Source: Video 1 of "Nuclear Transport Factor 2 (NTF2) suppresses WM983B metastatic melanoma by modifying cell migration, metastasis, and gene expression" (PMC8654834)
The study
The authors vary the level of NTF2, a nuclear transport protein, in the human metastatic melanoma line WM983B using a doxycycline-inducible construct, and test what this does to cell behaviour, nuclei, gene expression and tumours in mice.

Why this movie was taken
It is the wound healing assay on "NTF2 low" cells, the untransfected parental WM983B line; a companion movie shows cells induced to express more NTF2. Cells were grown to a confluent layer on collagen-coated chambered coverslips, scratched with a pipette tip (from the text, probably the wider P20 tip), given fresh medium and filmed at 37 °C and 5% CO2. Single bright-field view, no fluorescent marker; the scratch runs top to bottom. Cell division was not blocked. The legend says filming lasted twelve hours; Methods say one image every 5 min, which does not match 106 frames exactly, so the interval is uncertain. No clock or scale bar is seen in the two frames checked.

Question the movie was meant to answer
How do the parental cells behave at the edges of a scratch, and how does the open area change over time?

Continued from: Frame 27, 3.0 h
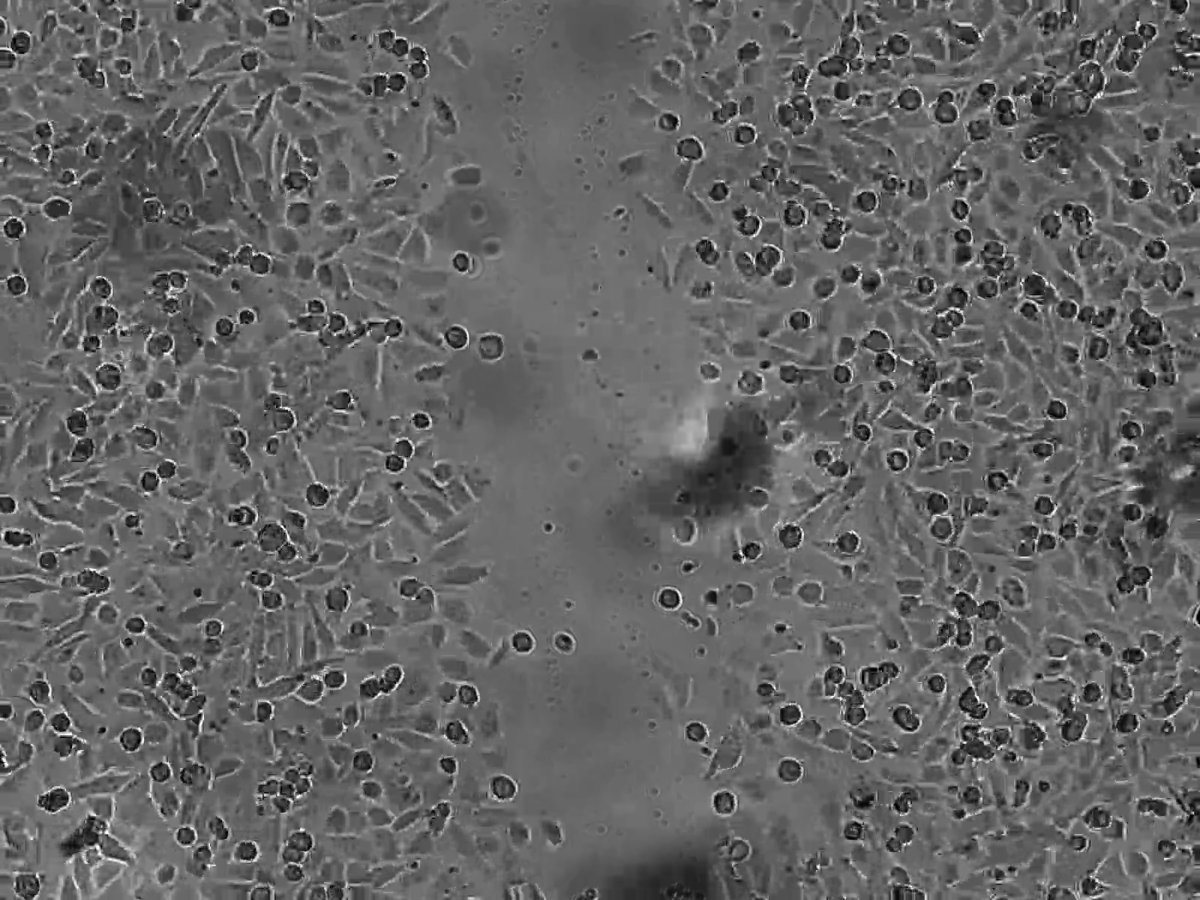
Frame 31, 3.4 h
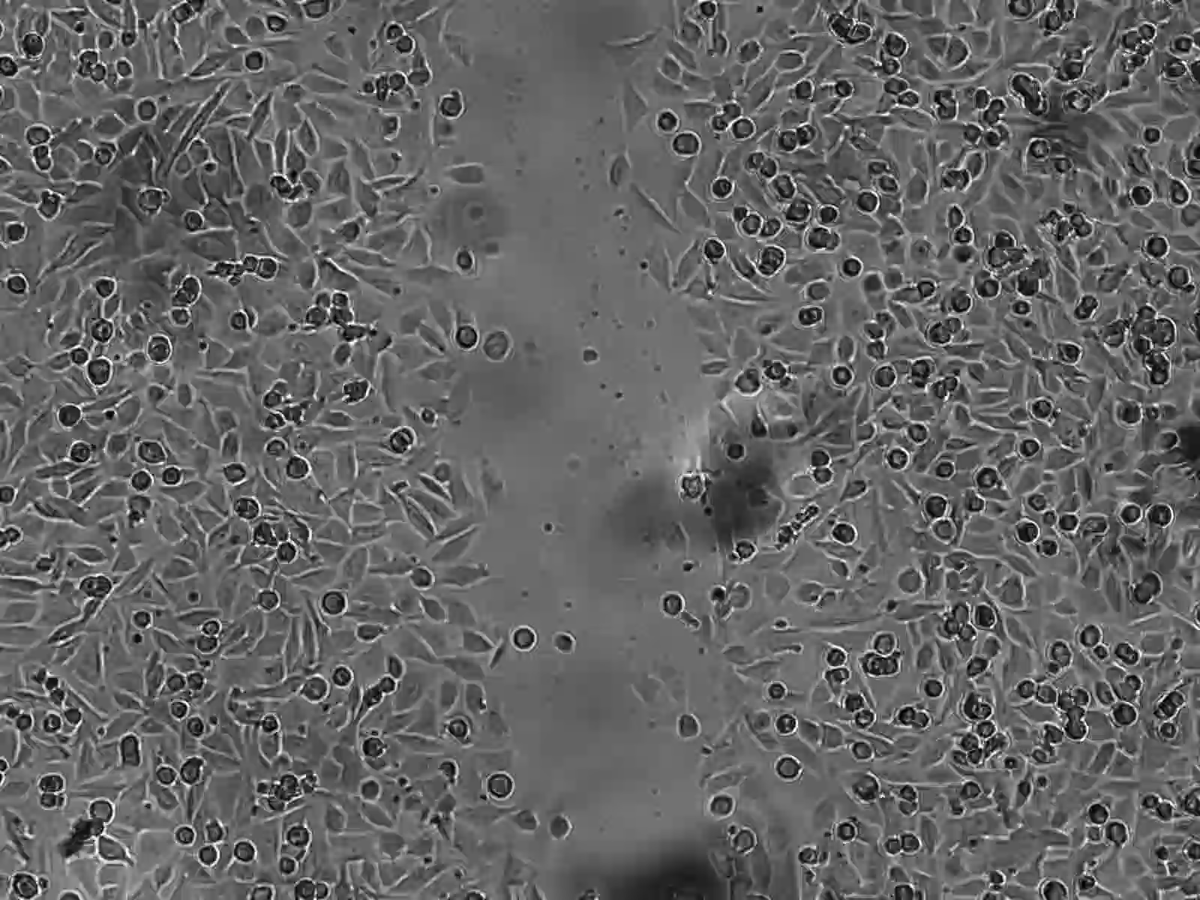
The border cells are still changing state one by one, with a small local gain for migration: on the upper right margin, flat and spindle-shaped cells reach a little farther into the lane, probably as actin protrusion finds lasting grip on collagen. Elsewhere the gap is about as wide as at 3.0 h. Outlines sharpen abruptly in the last image, so clearer edges alone do not mean spreading.

Just behind the right margin, a round refractile cell first becomes angular, then granular, and within a few frames is replaced by a beaded row of small bodies. This is the strongest sign of death so far, probably apoptotic blebbing and fragmentation, though rupture from scratch damage is possible.

On the upper left edge, a pointed oval cell quickly rounds up and gains a bright rim. Mitotic entry or loss of adhesion could explain this; no division is seen. Two round cells bordering the lane, one on each side, lose their rims and turn pale, consistent with early flattening or failing health.

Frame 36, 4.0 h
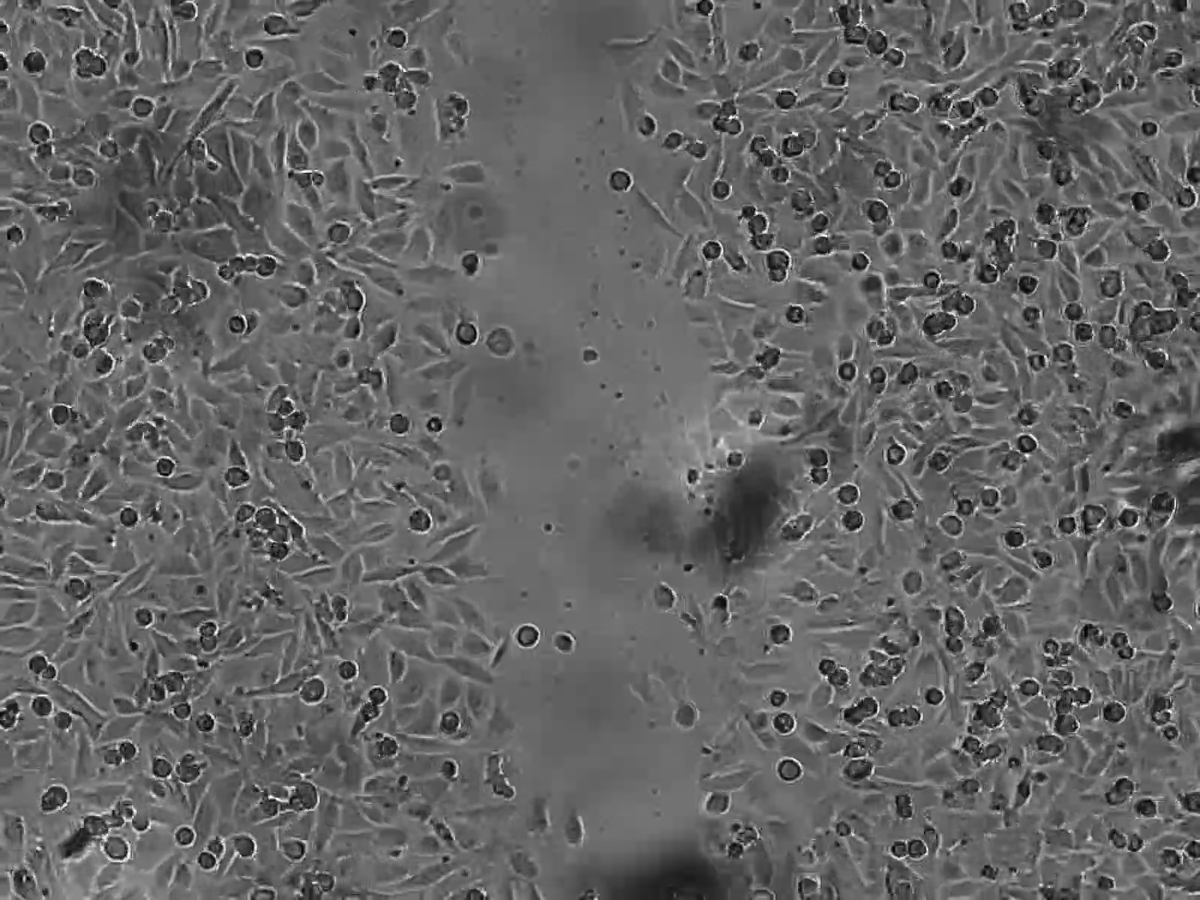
The border cells are still mainly changing shape, and their small gains add up slowly: the gap is only slightly narrower than at 3.4 h, about a fifth narrower than at the start. On the upper right margin, a flat oval cell draws in within two or three frames and becomes a round body with a bright rim. Such fast rounding, in a cell that stays put, fits mitotic entry, though loss of adhesion would look similar.

On the upper left edge, a round, bright-rimmed cell becomes two-lobed and granular. If it is the one that rounded at 3.4 h, the timing favours division, but blebbing or a second cell touching it remains possible. Lower on that margin, another round cell turns lumpy, with the same ambiguity, while two pale round cells beside it lengthen along the lane, probably as they gain grip.

Behind the right margin, the beaded row shrinks to a pale, irregular remnant rather than recovering, which supports the death reading. Of the round cells isolated in the lower lane, the one nearer the right margin loses its bright rim by 4.0 h and becomes a pale, uneven oval, which fits early flattening or failing health. The two near the left margin stay round.

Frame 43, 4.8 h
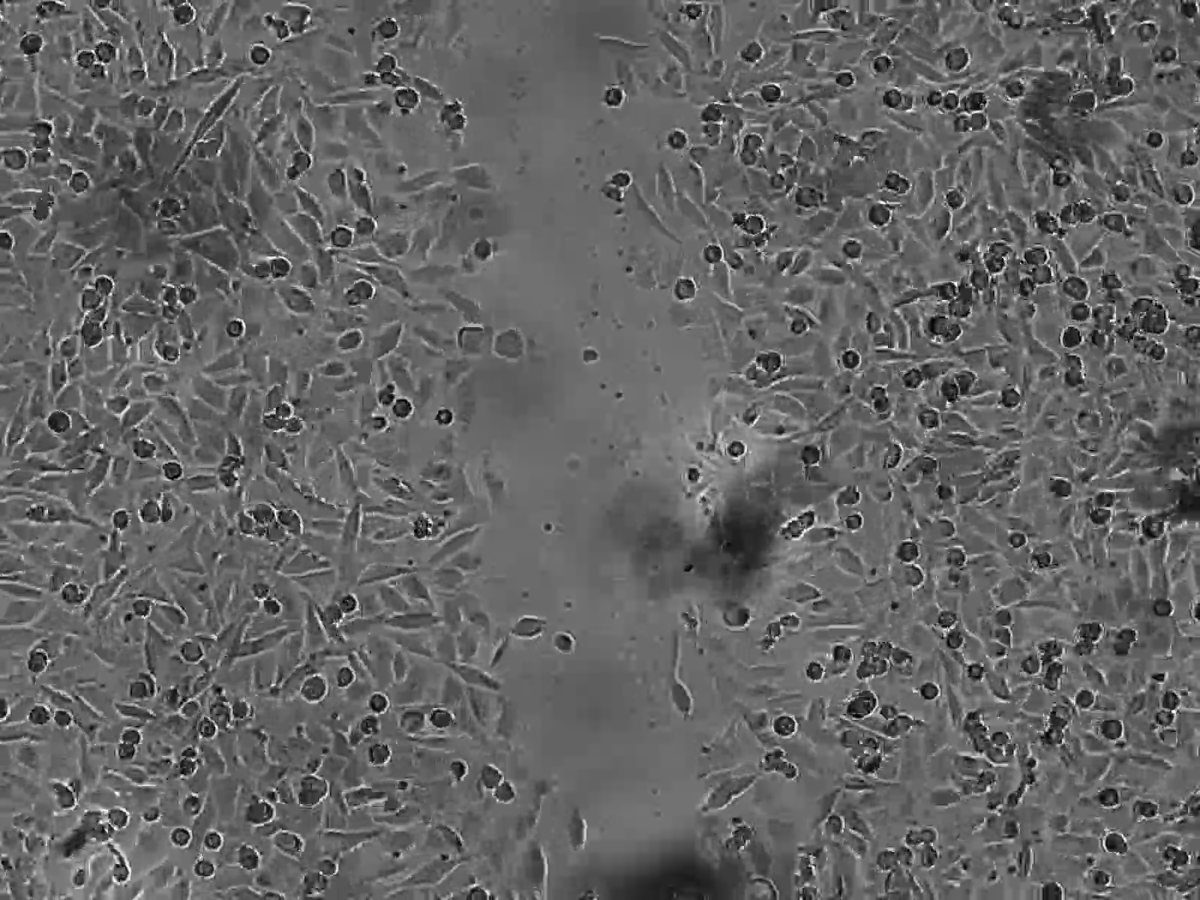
Cells at the wound edge are now spreading and polarising more convincingly, although the gap is only marginally narrower than at 4.0 h. Of two round cells lying free in the lower lane near the left margin, the nearer one loses its bright rim, then draws out into an oval while its partner stays round. This is the clearest spreading so far among the isolated cells: some are viable and can probably grip bare collagen. The cell near the right margin that had turned pale stretches briefly into a teardrop, then is lost from view by about 4.3 h; very thin flattening or detachment could explain this.

Higher on the left margin, two neighbouring flat, angular outlines replace one dark and one pale round body, probably re-spreading cells. On the lower right margin, a rounded cell gradually becomes a teardrop with a long, thin process running along the lane, and a cell below it also elongates. Polarity is therefore returning without consistently pointing into the wound.

On the upper right margin, a bright round cell becomes two-lobed and granular, which could be division, blebbing or contact. Across the lane, another turns lumpy, more suggestive of blebbing.

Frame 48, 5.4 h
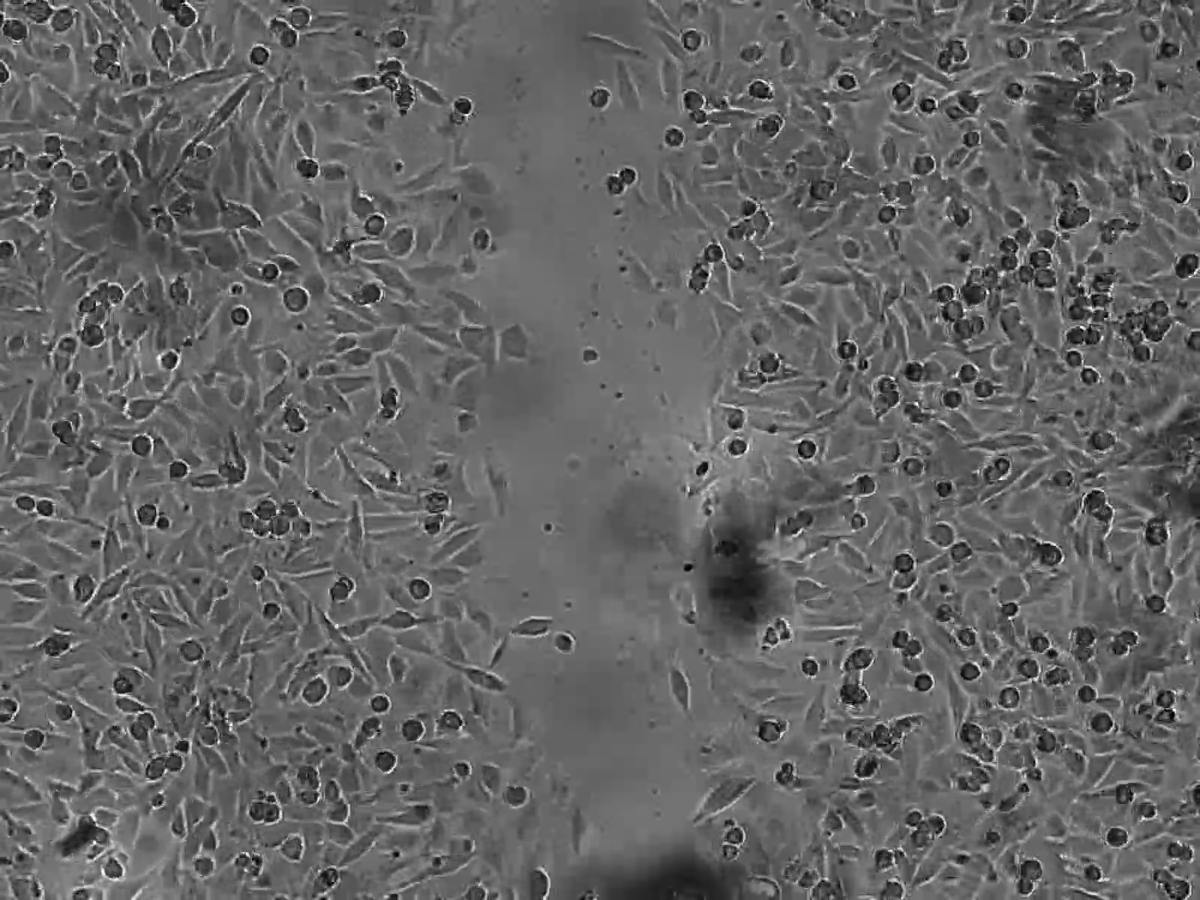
Some border cells are consolidating a spindle shape, but this polarity still does little to close the gap, which is about as wide as at 4.8 h. On the lower right margin, the teardrop cell draws in its long process over several frames while its body stays almost in place. Probably actomyosin pulled in a weakly anchored process, so the cell became compact without net migration. The cell below it grows into a larger spindle slanting into the lane. The free oval cell in the lower lane also becomes longer and more pointed, supporting real grip on collagen, while its neighbour stays round.

On the upper right margin, the two-lobed body resolves into two smooth, touching round cells. That weakens blebbing and fits division, although contact between two existing cells remains possible. Lower down, a round cell shifts away from the lane toward another without spreading, more like drift than crawling.

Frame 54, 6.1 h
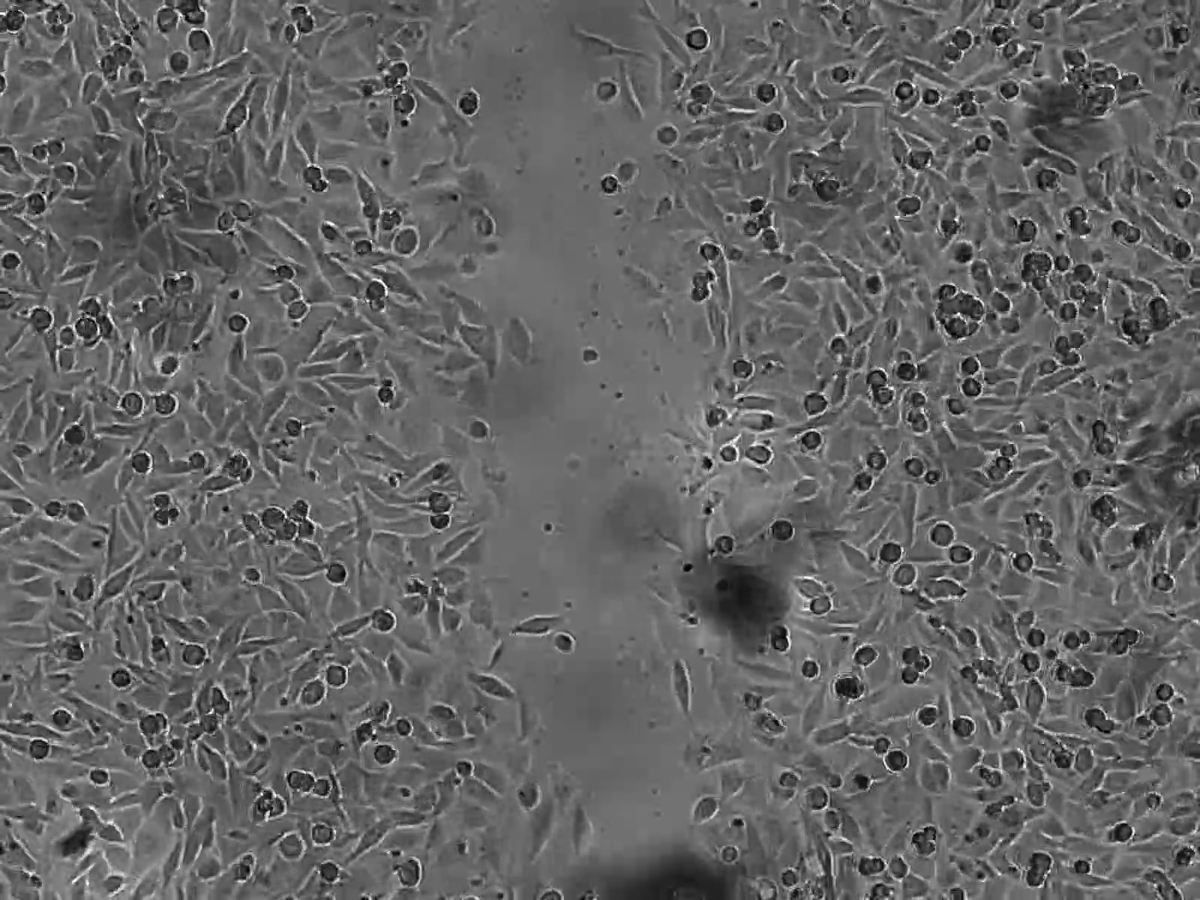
Polarity in individual border cells is often short-lived, yet the margins still creep inward: the gap is slightly narrower than at 5.4 h and has shrunk to about three quarters of its starting width. The large spindle on the lower right margin holds its shape for most of the interval, then shortens late into a small oval, probably because actomyosin contraction overcame its grip; rounding for mitosis is possible. On the left margin, by contrast, a flat angular cell above mid-height draws into a leaf shape at the lane edge, and near the bottom two spindle cells become more distinct. Both fit continued spreading, mostly along the wound rather than across it.

At the middle of the right margin, one round cell is abruptly replaced by two adjacent bodies that then move apart. This fits division, although a neighbouring cell rounding up could look the same.

In and beside the upper lane, three round cells turn pale without elongating, so early flattening and failing health remain equally possible.

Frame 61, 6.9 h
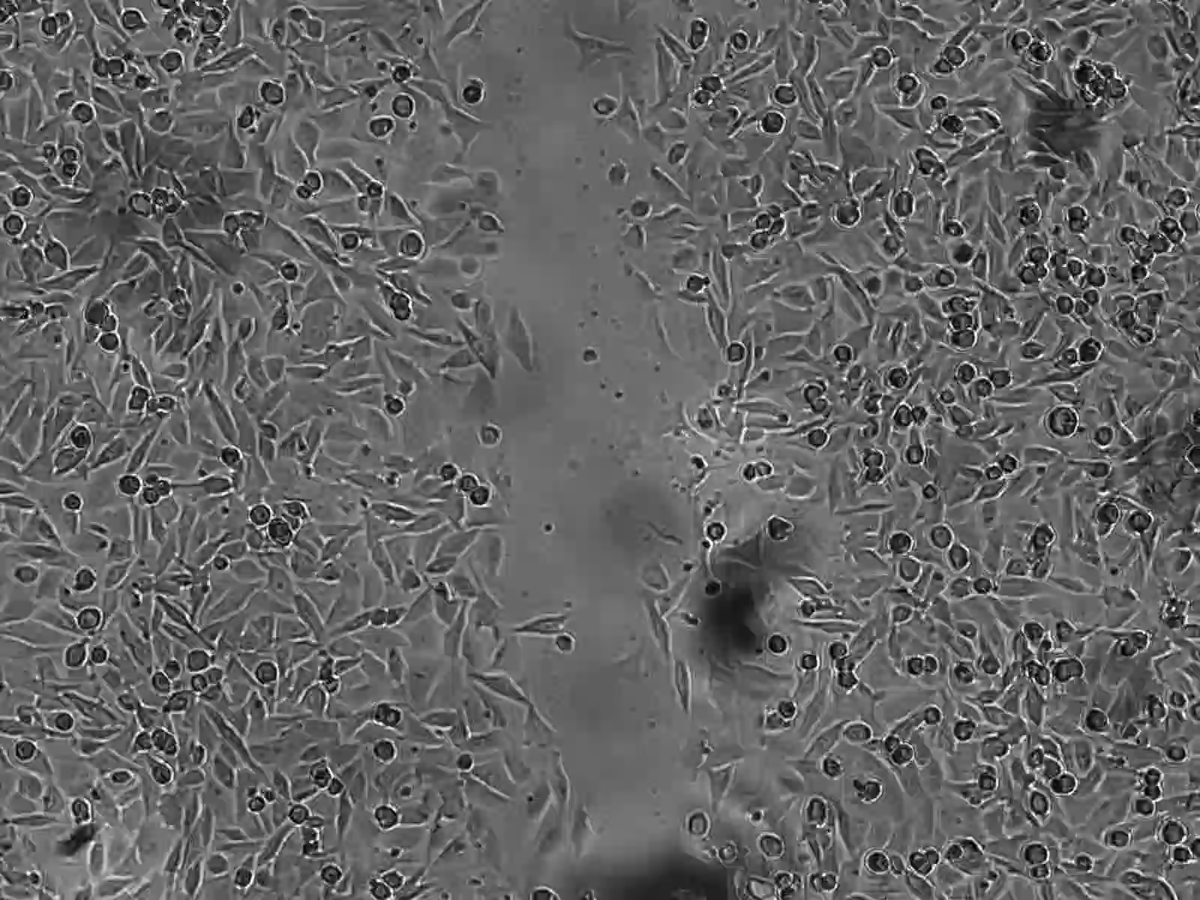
Spreading is now giving small, local advances into the wound, chiefly in its lower half; the upper gap is about as wide as at 6.1 h. On the lower left margin, a leaf-shaped cell gradually lengthens into a larger spindle whose tip reaches obliquely into the lane. Opposite it, another spindle becomes distinct at the right edge, lying mostly along the lane. At the top, a thin cell within the gap becomes broader and branched. Probably actin protrusion is finding lasting grip on collagen, still cell by cell. The free spindle in the lower lane stays stretched beside its round neighbour.

Behind the right margin, two touching, bright-rimmed cells flatten into angular, elongated forms within a few frames, fitting re-spreading, possibly after division. Farther back, an unusually large round cell appears around 6.6 h and stays put, a good candidate for mitosis, though no division is seen. Nearby, a granular body becomes a lumpy cluster, then two rounder bodies; blebbing, division and regrouping loose cells all remain possible.

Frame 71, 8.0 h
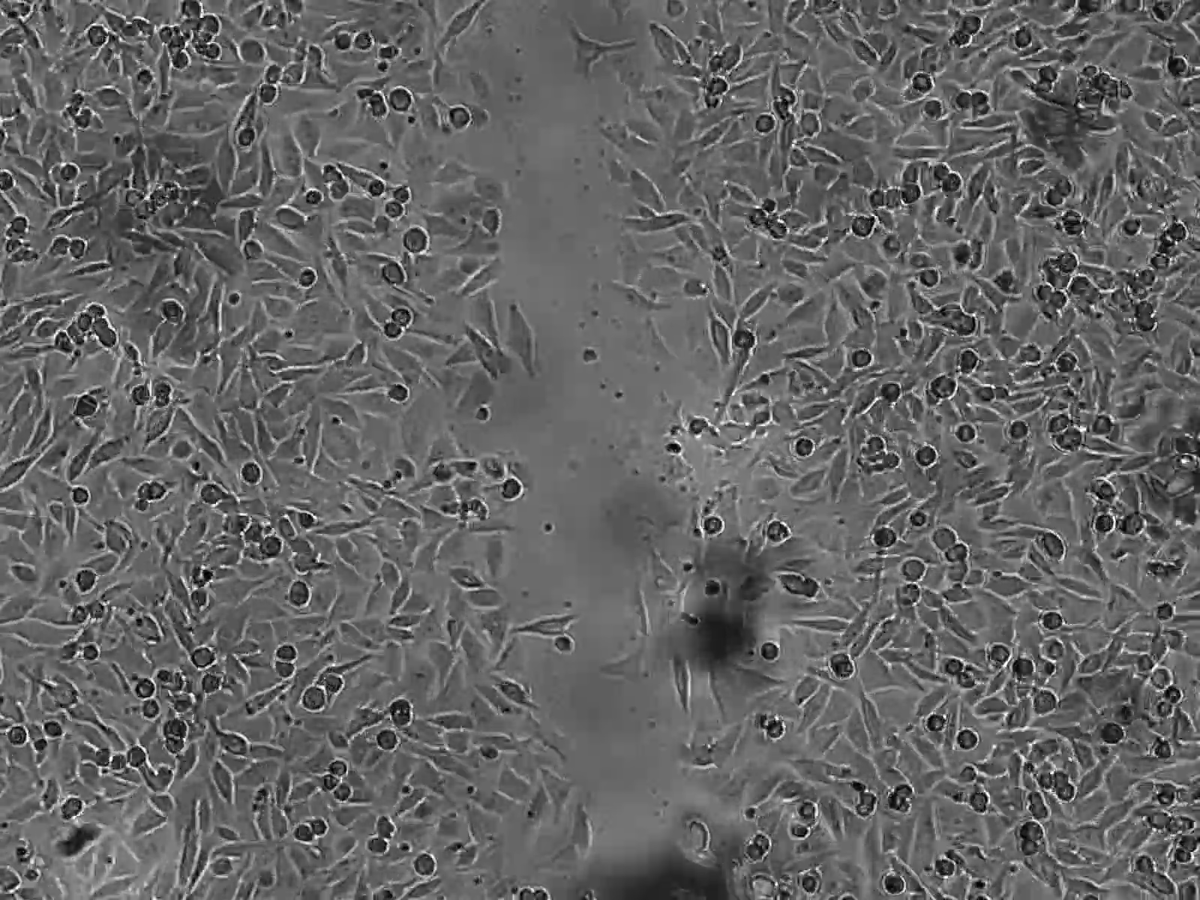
Cells on the upper margins are now re-spreading, and the lane narrows further just above and around mid-height, while its very top changes little. On the upper right, the pale round cells give way to angular and spindle-shaped cells reaching slightly into the lane; on the upper left, pale bodies become an oval and a flat, pointed cell. For these border cells, this favours early flattening over the failing health I left open at 6.1 h. Actin protrusion is probably gaining lasting collagen grip, while the branched cell at the top of the gap holds its arms with little travel.

Gains are still uneven: the lower left spindle becomes shorter and thicker, probably as contraction pulls its tip back. Near mid-height on the left, a round cell shifts toward the lane without spreading, more like drift.

Behind the right margin, the unusually large round cell stays put until 7.8 h, then smaller bodies occupy its place by 8.0 h. The long rounding and quick change fit division, though crowding prevents certainty about its daughters.

